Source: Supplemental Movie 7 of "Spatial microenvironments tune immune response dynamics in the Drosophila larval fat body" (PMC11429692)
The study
The authors inject bacteria into living early third-instar Drosophila larvae, film bacteria and antimicrobial peptide reporters across the body, and test what sets where the fat body responds. One thing they examine is the flow of hemolymph, the internal fluid, which the tube-like heart (dorsal vessel) normally pumps from posterior to anterior.

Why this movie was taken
It is part of the test of the heart's role in fluid flow. Myosin heavy chain is knocked down in the heart (NP1029-Gal4; UAS-Mhc-RNAi) to remove the heartbeat; the body wall muscles are not targeted. The larva carries injected E. coli expressing the red fluorescent protein tdTomato. Single panel, false colour from dark purple (dim) to yellow-white (bright); not everything bright need be bacteria. Anterior is to the left. The movie plays in real time; the frame interval and the time since injection are not given. Scale bar 250 µm.

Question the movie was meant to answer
Do bacteria in the hemolymph of this larva move, and if so where, in what direction and with what timing?

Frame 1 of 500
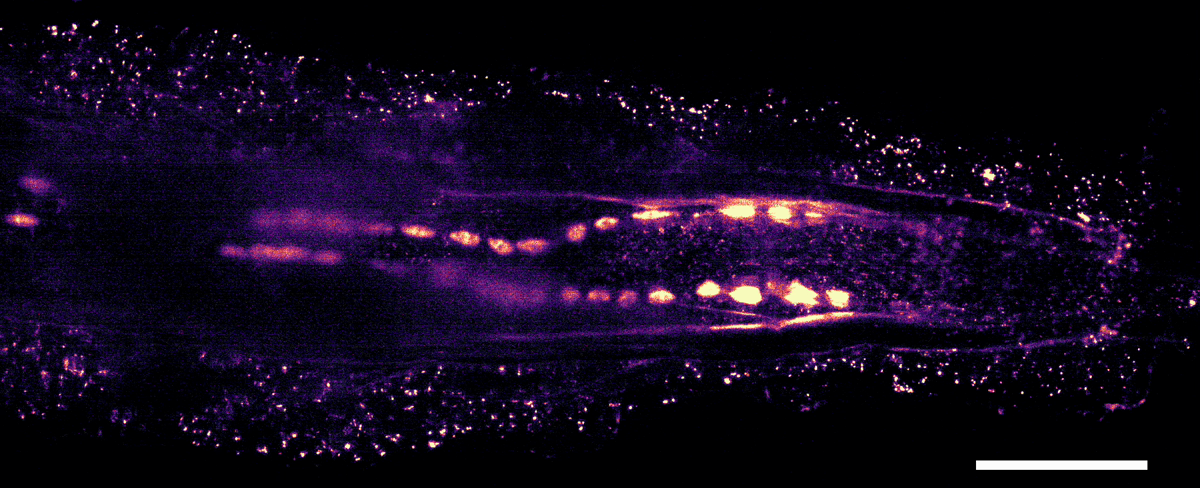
A fly larva has an open circulation: hemolymph bathes the fat body, gut and muscles directly, and the dorsal vessel normally draws it in through ostia in the posterior heart and pumps it forward through the aorta. Here the heart muscle lacks its motor, myosin heavy chain, so it should not be able to beat, while the body wall muscles keep theirs. The injected tdTomato E. coli serve as tracers: any transport that remains must come from another force, such as body wall contraction or gut movement, or from diffusion and bacterial motility.

The two rows of bright, bead-like cells flanking the midline are probably pericardial nephrocytes, which filter hemolymph; their signal could be tdTomato taken from the fluid, autofluorescence or both. They are brightest toward the posterior, beside the wide heart chamber, and the finely speckled band between the rows is probably that chamber or the hemolymph around it, with free bacteria in it. The long bright lines outside them are probably tracheal trunks. The dense puncta along both flanks could be bacteria stuck to tissue, bacteria inside hemocytes, or cuticle autofluorescence. One frame cannot separate drifting from attached particles, nor confirm that the heart is still, so flow remains untested.

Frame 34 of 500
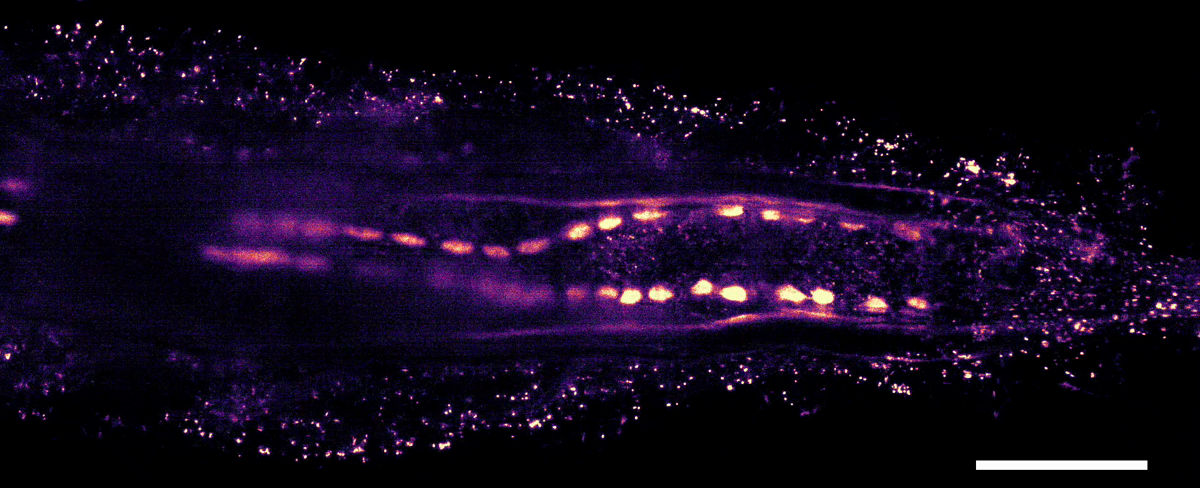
Bacteria in the hemolymph already shift along the flanks before the body contracts. On one flank, puncta deep to the outer rim drift backward at roughly 1 µm per frame, then turn and move forward at 1 to 4 µm per frame as the tail end twitches slightly (about frames 14 to 22). The outermost puncta and the nephrocytes beside the chamber stay almost still, so the inner puncta are probably free bacteria between body wall and fat body. The outer ones are attached to cuticle, or sit in sessile cells.

From about frame 29 the body wall muscles, which keep their myosin, contract from the tail. The tail end of the tracheae goes forward by roughly 40 µm. Bacteria beside the rear chamber are driven forward at about 2 µm per frame, the fastest near 7, ahead of the nephrocytes next to them. This is the squeeze expected when posterior hemolymph is pressurised. The two pericardial rows keep their spacing, so no lateral heartbeat shows.

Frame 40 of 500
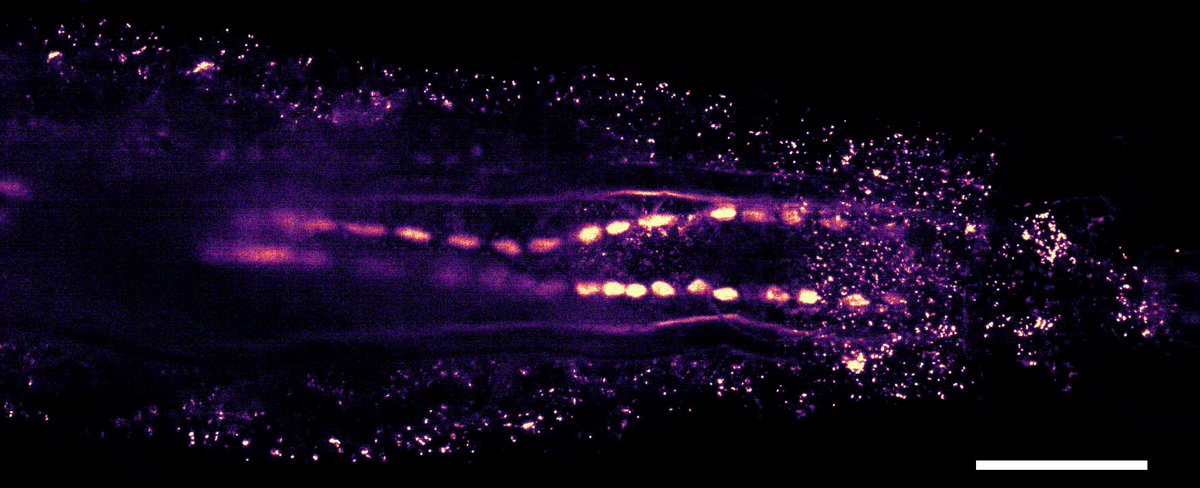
The hind body wall muscles shorten and then pause, squeezing the chamber region from both ends and pushing bacteria along the flanks. The rearmost pericardial cells go forward about 30 µm and mid-chamber cells 10 to 15 µm, while those at the front of the chamber slide back about 15 µm. The rows keep almost the same separation, so this is body wall deformation, not a lateral heartbeat.

Bacteria beside the rear chamber run forward at about 3 µm per frame, the fastest at 8 to 9, outpacing the nephrocytes next to them. Farther forward on the flanks, inner puncta also run forward, at up to 5 to 8 µm per frame, although the outer rim and the nearby tissue shift backward. Moving against the tissue, they are probably free in hemolymph.

A dense field of puncta appears over the rear chamber while the last nephrocytes blur, so the dorsal wall has probably tilted into focus. Its brightest clusters stop with the tissue and are attached, but puncta between the rows keep moving among them.

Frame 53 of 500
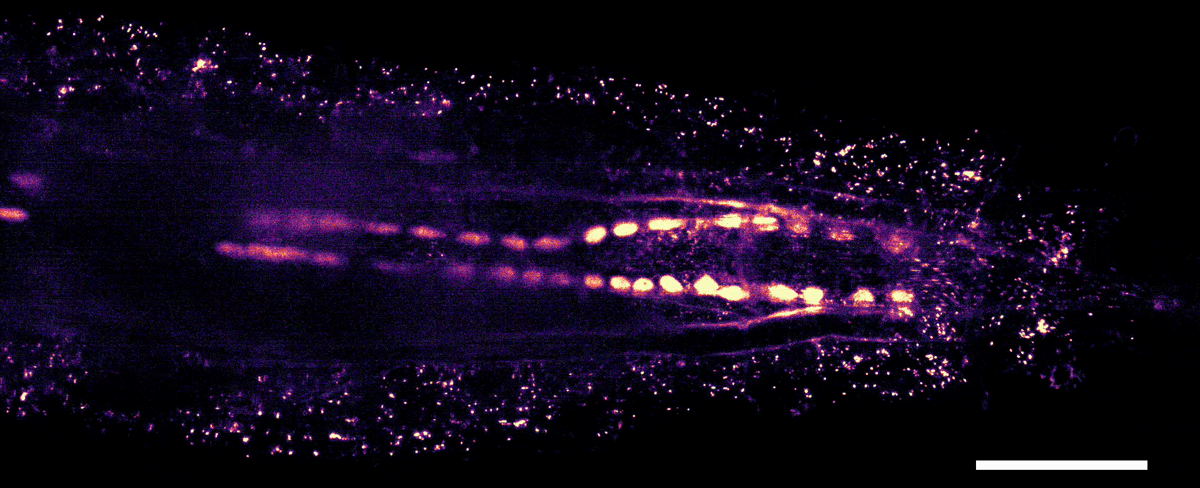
The hind body loosens from its compressed pause, and bacteria begin to run back toward the tail. Between the rear nephrocytes, puncta move backward at about 3 µm per frame with some shuttling forward, at a time when the nearby nephrocytes still creep forward by less than 1 µm per frame and the brightest wall clusters are nearly still. These are probably free bacteria, seen among attached ones. On one flank the inner puncta then turn backward too, at about 3 µm per frame.

The contraction does not travel forward as a crawling wave. Pericardial cells beside the chamber hold position and then slip back about 10 µm, mostly at the end; the most anterior ones drift back nearer 20 µm. The wall puncta leave focus as the rear nephrocytes and tracheae sharpen, so the wall is probably lifting relative to deeper tissue.

The two rows draw together by roughly 12 to 16 µm along the chamber. This is gradual and one-way, unlike a beat; body wall deformation, tissue roll or alary muscle pull could cause it.

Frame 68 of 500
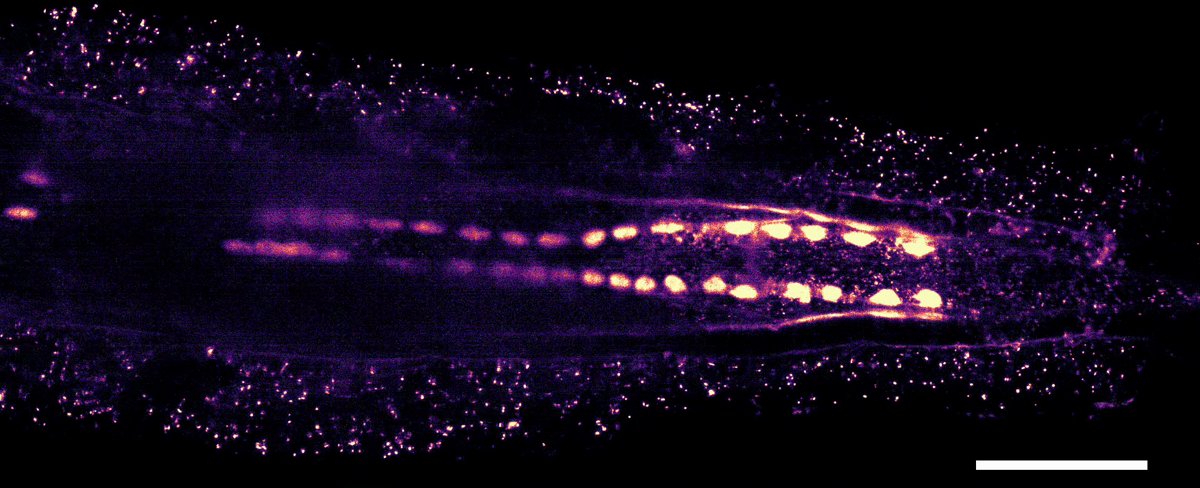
The hind body wall relaxes, the compressed segments lengthen, and hemolymph carries bacteria backward along both flanks. Between body wall and fat body the bacteria stream toward the tail at 2 to 4 µm per frame, the fastest near 10, and single ones cover about 100 µm. They outrun the nephrocytes, which move back at 1 to 2 µm per frame, and pass outer-rim puncta that are nearly still or shift slightly forward. Re-expansion probably lowers pressure in the hind segments and draws fluid back into them. The flow is therefore driven by body wall shape, not by the heart.

The rearmost pericardial cells slide back 30 to 40 µm and those just ahead about 25 µm, while cells at the front of the chamber hardly move. This roughly reverses the earlier compression and slows with time, as expected of recoil of stretched cuticle once the muscles let go.

The two rows do not pulse sideways. As the rear nephrocytes sharpen, fine puncta appear between and around them; the brighter ones keep their places beside the same cells late in the interval and are probably stuck there.

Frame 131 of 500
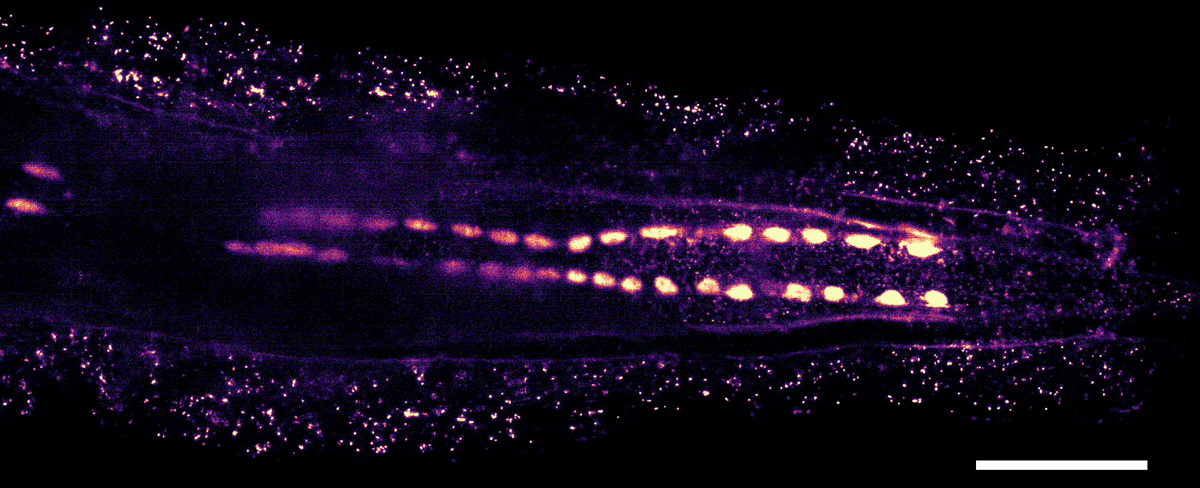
Bacteria keep flowing along the flanks after the hind body has nearly stopped, and on one flank the stream reverses. There the inner puncta run backward at about 3.5 µm per frame, slow, turn at about frame 95, and then run forward at about 3 µm per frame, the fastest near 6. Single bacteria cover more than 100 µm each way. On the other flank the drift stays backward and slower, below 1 µm per frame, so hemolymph moves in opposite directions on the two sides. The outer rim hardly moves, which marks the streaming bacteria as free.

Tissue moves far less. The rearmost pericardial cells slip back another 7 to 10 µm as recoil ends, while cells at the front of the chamber move forward roughly 20 µm. The tissue ahead therefore shortens a little, and this probably displaces the fluid, though gut movement could contribute.

Bacteria between the rows at the chamber's front also drift backward at 1 to 2 µm per frame before settling. The rows draw together slowly by 7 to 10 µm without pulsing. Brighter puncta beside the rear nephrocytes stay with those cells, so they are probably attached.

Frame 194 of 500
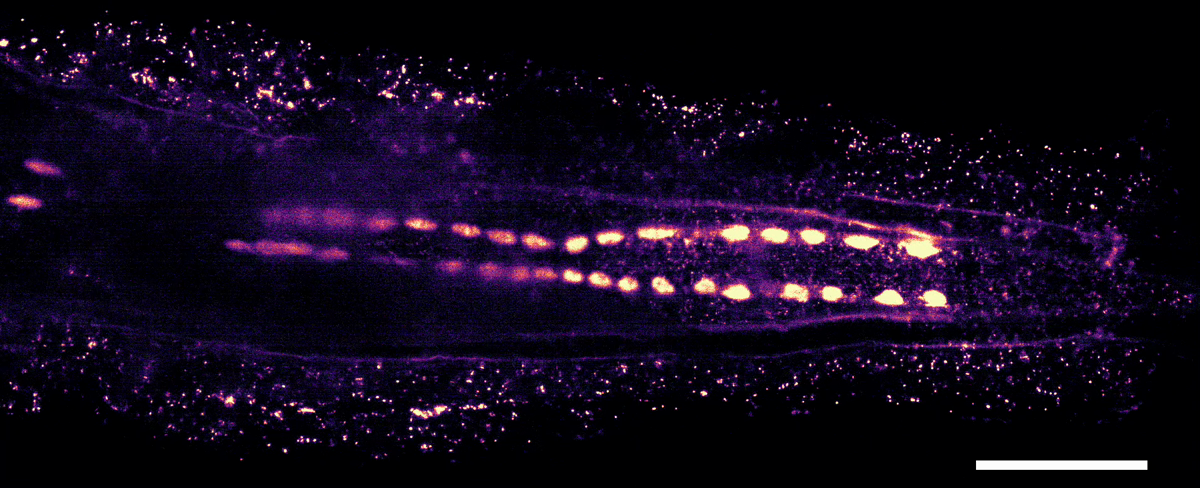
The larva settles toward rest, and the forward stream on one flank dies away. There bacteria still run forward at about 1.5 µm per frame, single ones covering about 100 µm, until they nearly stop at about frame 175. They then only sway together by a few µm. The other flank and the outer rim are almost still. Free bacteria thus coast to a halt when the body wall stops changing shape, as expected without a pump.

Pericardial cells beside the chamber creep forward by only about 5 µm, and the two rows keep their spacing. A faint rhythm is nevertheless present: nephrocytes at the chamber's front slide lengthwise by 1 to 2 µm about every 5 to 6 frames, and those at its rear slide in the opposite phase, while outer-rim puncta stay fixed. The rows hardly part or close with it, so it is not an evident pumping stroke. It could be a residual twitch of the heart, an alary muscle rhythm or gut movement.

Some anterior flank clusters sharpen early and then hold their places. They are probably attached, or inside sessile hemocytes, and newly in focus.

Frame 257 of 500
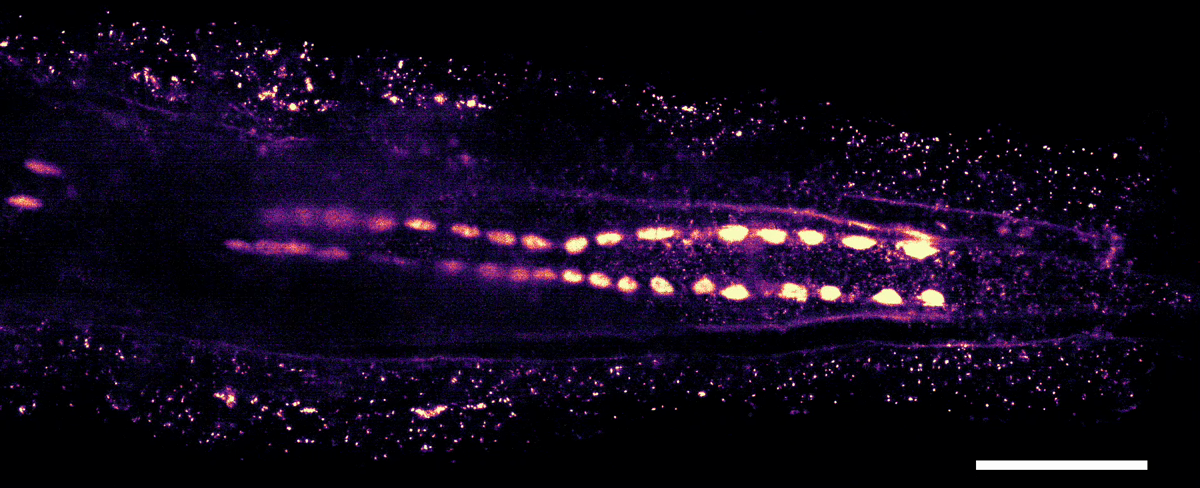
The larva stays at rest and the hemolymph is nearly still. On one flank the inner bacteria sway together by a few µm, then from about frame 235 creep forward at roughly 0.5 µm per frame, a few by as much as 45 µm. The other flank hardly moves. Slow, coherent creep on one side suggests a weak pressure change, perhaps from muscle tone, rather than diffusion.

The pericardial cells creep forward by only 2 to 5 µm and the two rows keep their spacing. The faint lengthwise rhythm continues, about every 5 to 6 frames and 1 to 2 µm in extent, opposite in phase at the two ends of the chamber. Bacteria between the rows move with it but show no net travel, so whatever drives it (residual heart twitch, alary muscle or gut) pumps no visible stream.

The prominent anterior flank clusters keep their places, which fits attached bacteria or bacteria-laden sessile hemocytes. Some fainter puncta near them dim without a path, so a small depth change is likely for those.

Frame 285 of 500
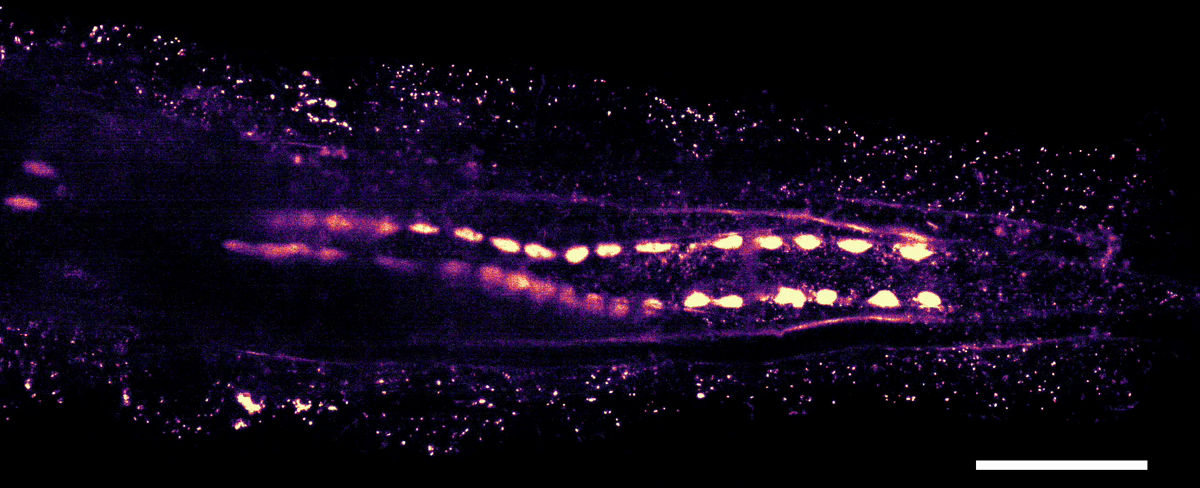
The resting body moves again, and hemolymph moves before the tissue around the heart. From about frame 264, bacteria on one flank surge forward, the fastest at 7 to 10 µm per frame, and a few travel 90 to 130 µm within about a dozen frames. Bacteria between the rows at the chamber's front also shift forward, at about 1.5 µm per frame. On the other flank the anterior bacteria instead run backward at about 2 µm per frame. The nephrocytes still move by less than 1 µm per frame lengthwise, so the bacteria are free, and wall muscles probably push fluid from one side of the body to the other.

Near the end, pericardial cells beside the front of the chamber swing sideways, roughly 30 µm in one row and 15 µm in the other, so the rows part locally by about 15 µm. The row that moves more also blurs and has probably changed depth; the rearmost cells barely move. Both rows shift the same way, unlike symmetric heart filling, so displaced gut, fat body or hemolymph probably pushes them.

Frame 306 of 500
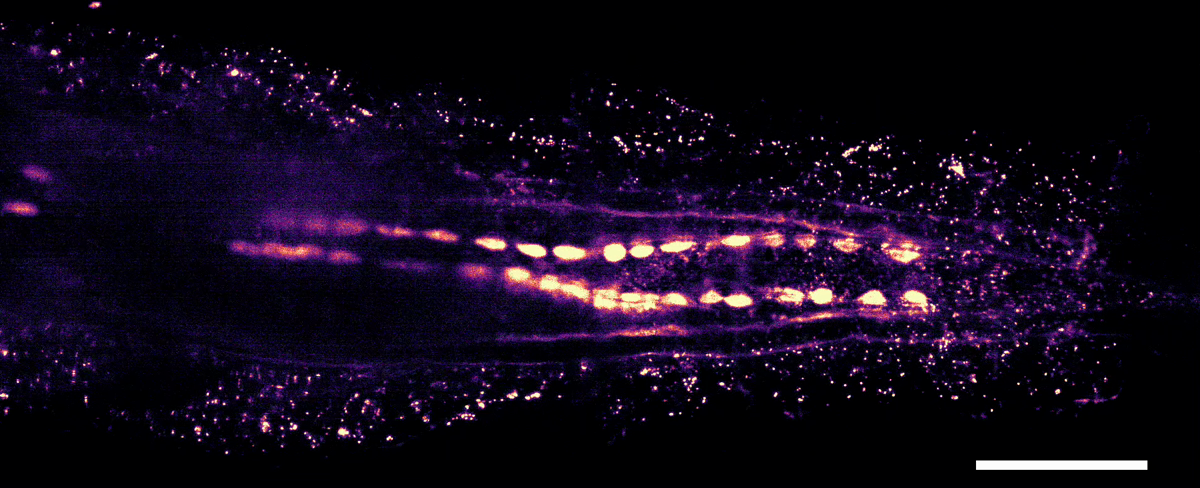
The body wall around the heart shortens from both ends toward mid-chamber, probably because longitudinal muscles contract in several hind segments, and bacteria are driven inward with it. On one flank ahead of the chamber, bacteria run backward about 70 µm in 18 frames, starting before the nephrocytes there begin their main slide. Behind the chamber, puncta on the wall and flanks run forward at about 2 µm per frame, ahead of the rear nephrocytes. Bacteria between the rows at the chamber's front go backward at about 2 µm per frame, no faster than the cells beside them, so tissue may simply carry them.

The row blurred by the earlier swing brightens first, then sharpens, so it is probably returning toward its former depth. In the second half, pericardial cells at the front of the chamber slide backward 50 to 60 µm, and the rearmost ones move forward about 20 µm. Mid-chamber cells shift about 10 to 20 µm and the most anterior nephrocytes stay nearly in place, so tissue behind them is stretched. Both rows move together without pulsing, which argues for body wall muscle rather than heartbeat.

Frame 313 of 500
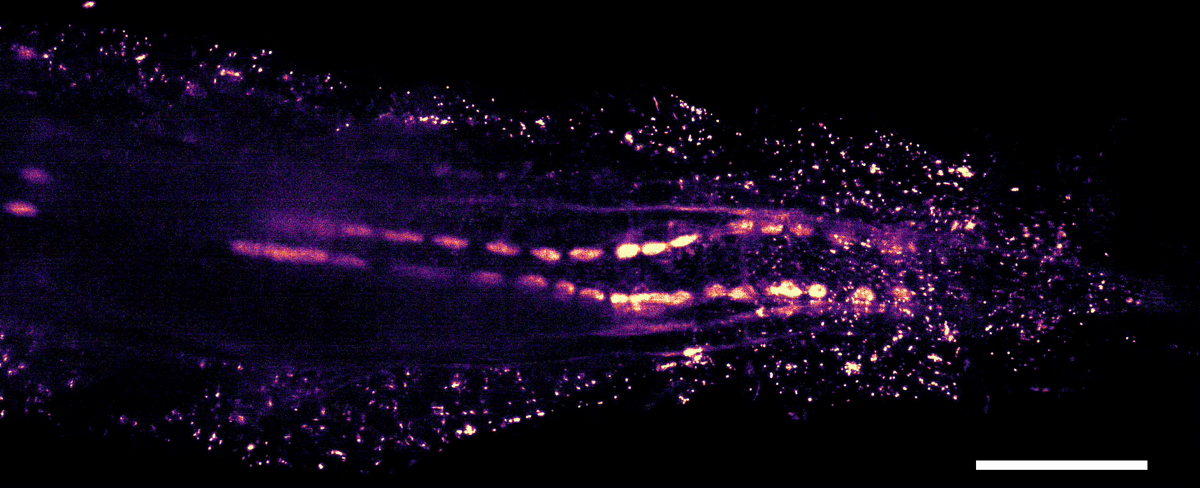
The hind body wall is still shortening toward mid-chamber and squeezes hemolymph forward. Along one side, between trachea and flank, bacteria run forward by about 60 µm in 8 frames, past nephrocytes at the front of the chamber that slide the other way. Puncta over the tail and rear flanks also go forward at about 4 µm per frame, the fastest near 9, while the rearmost nephrocytes manage only about 1. The first are probably free bacteria in displaced fluid; the second include wall-bound ones moving with the telescoping segments. Bacteria between the rows at the chamber's front move backward with the tissue.

Pericardial cells at the front of the chamber slide back another 20 to 40 µm, and the rearmost ones move forward 15 to 20 µm. One row swings about 20 µm and the other less, so mid-chamber bows sideways without rebounding, which fits buckling better than heart filling.

As the rear nephrocytes dim, a dense field of puncta sharpens over them, so the dorsal wall has probably tilted into focus again. On one flank, clusters gather and persist, probably as the wall folds.

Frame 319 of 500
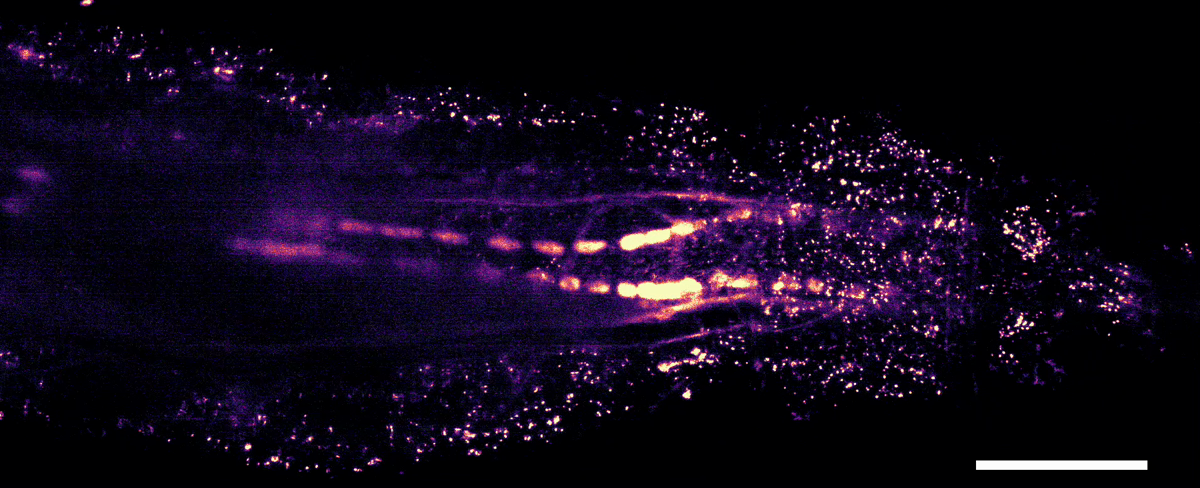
The tail wall keeps advancing while the nephrocytes ahead of it have nearly stopped, so the last segments telescope into the compressed block. Puncta over the tail run forward at about 5 µm per frame, some 30 µm in all, with little spread in speed, as puncta attached to one sheet should. On one anterior flank a forward stream of bacteria continues, the longest path about 60 µm, so the squeeze still pushes hemolymph ahead of it.

Pericardial cells along the chamber shift by only about 10 µm or less lengthwise, while mid-chamber swings sideways 10 to 15 µm. Both rows swing together, so this is tissue displacement, not a heartbeat.

Behind the rear nephrocytes a transverse boundary sharpens, probably a fold between telescoped segments. The rearmost nephrocytes fade beneath sharpening puncta while mid-chamber nephrocytes brighten strongly. This graded change suggests the hind body is tilting through the focal plane; rapid uptake of bacterial tdTomato is much less likely. Puncta between the rear nephrocytes move to and fro, faster than the cells beside them, and are probably free bacteria.

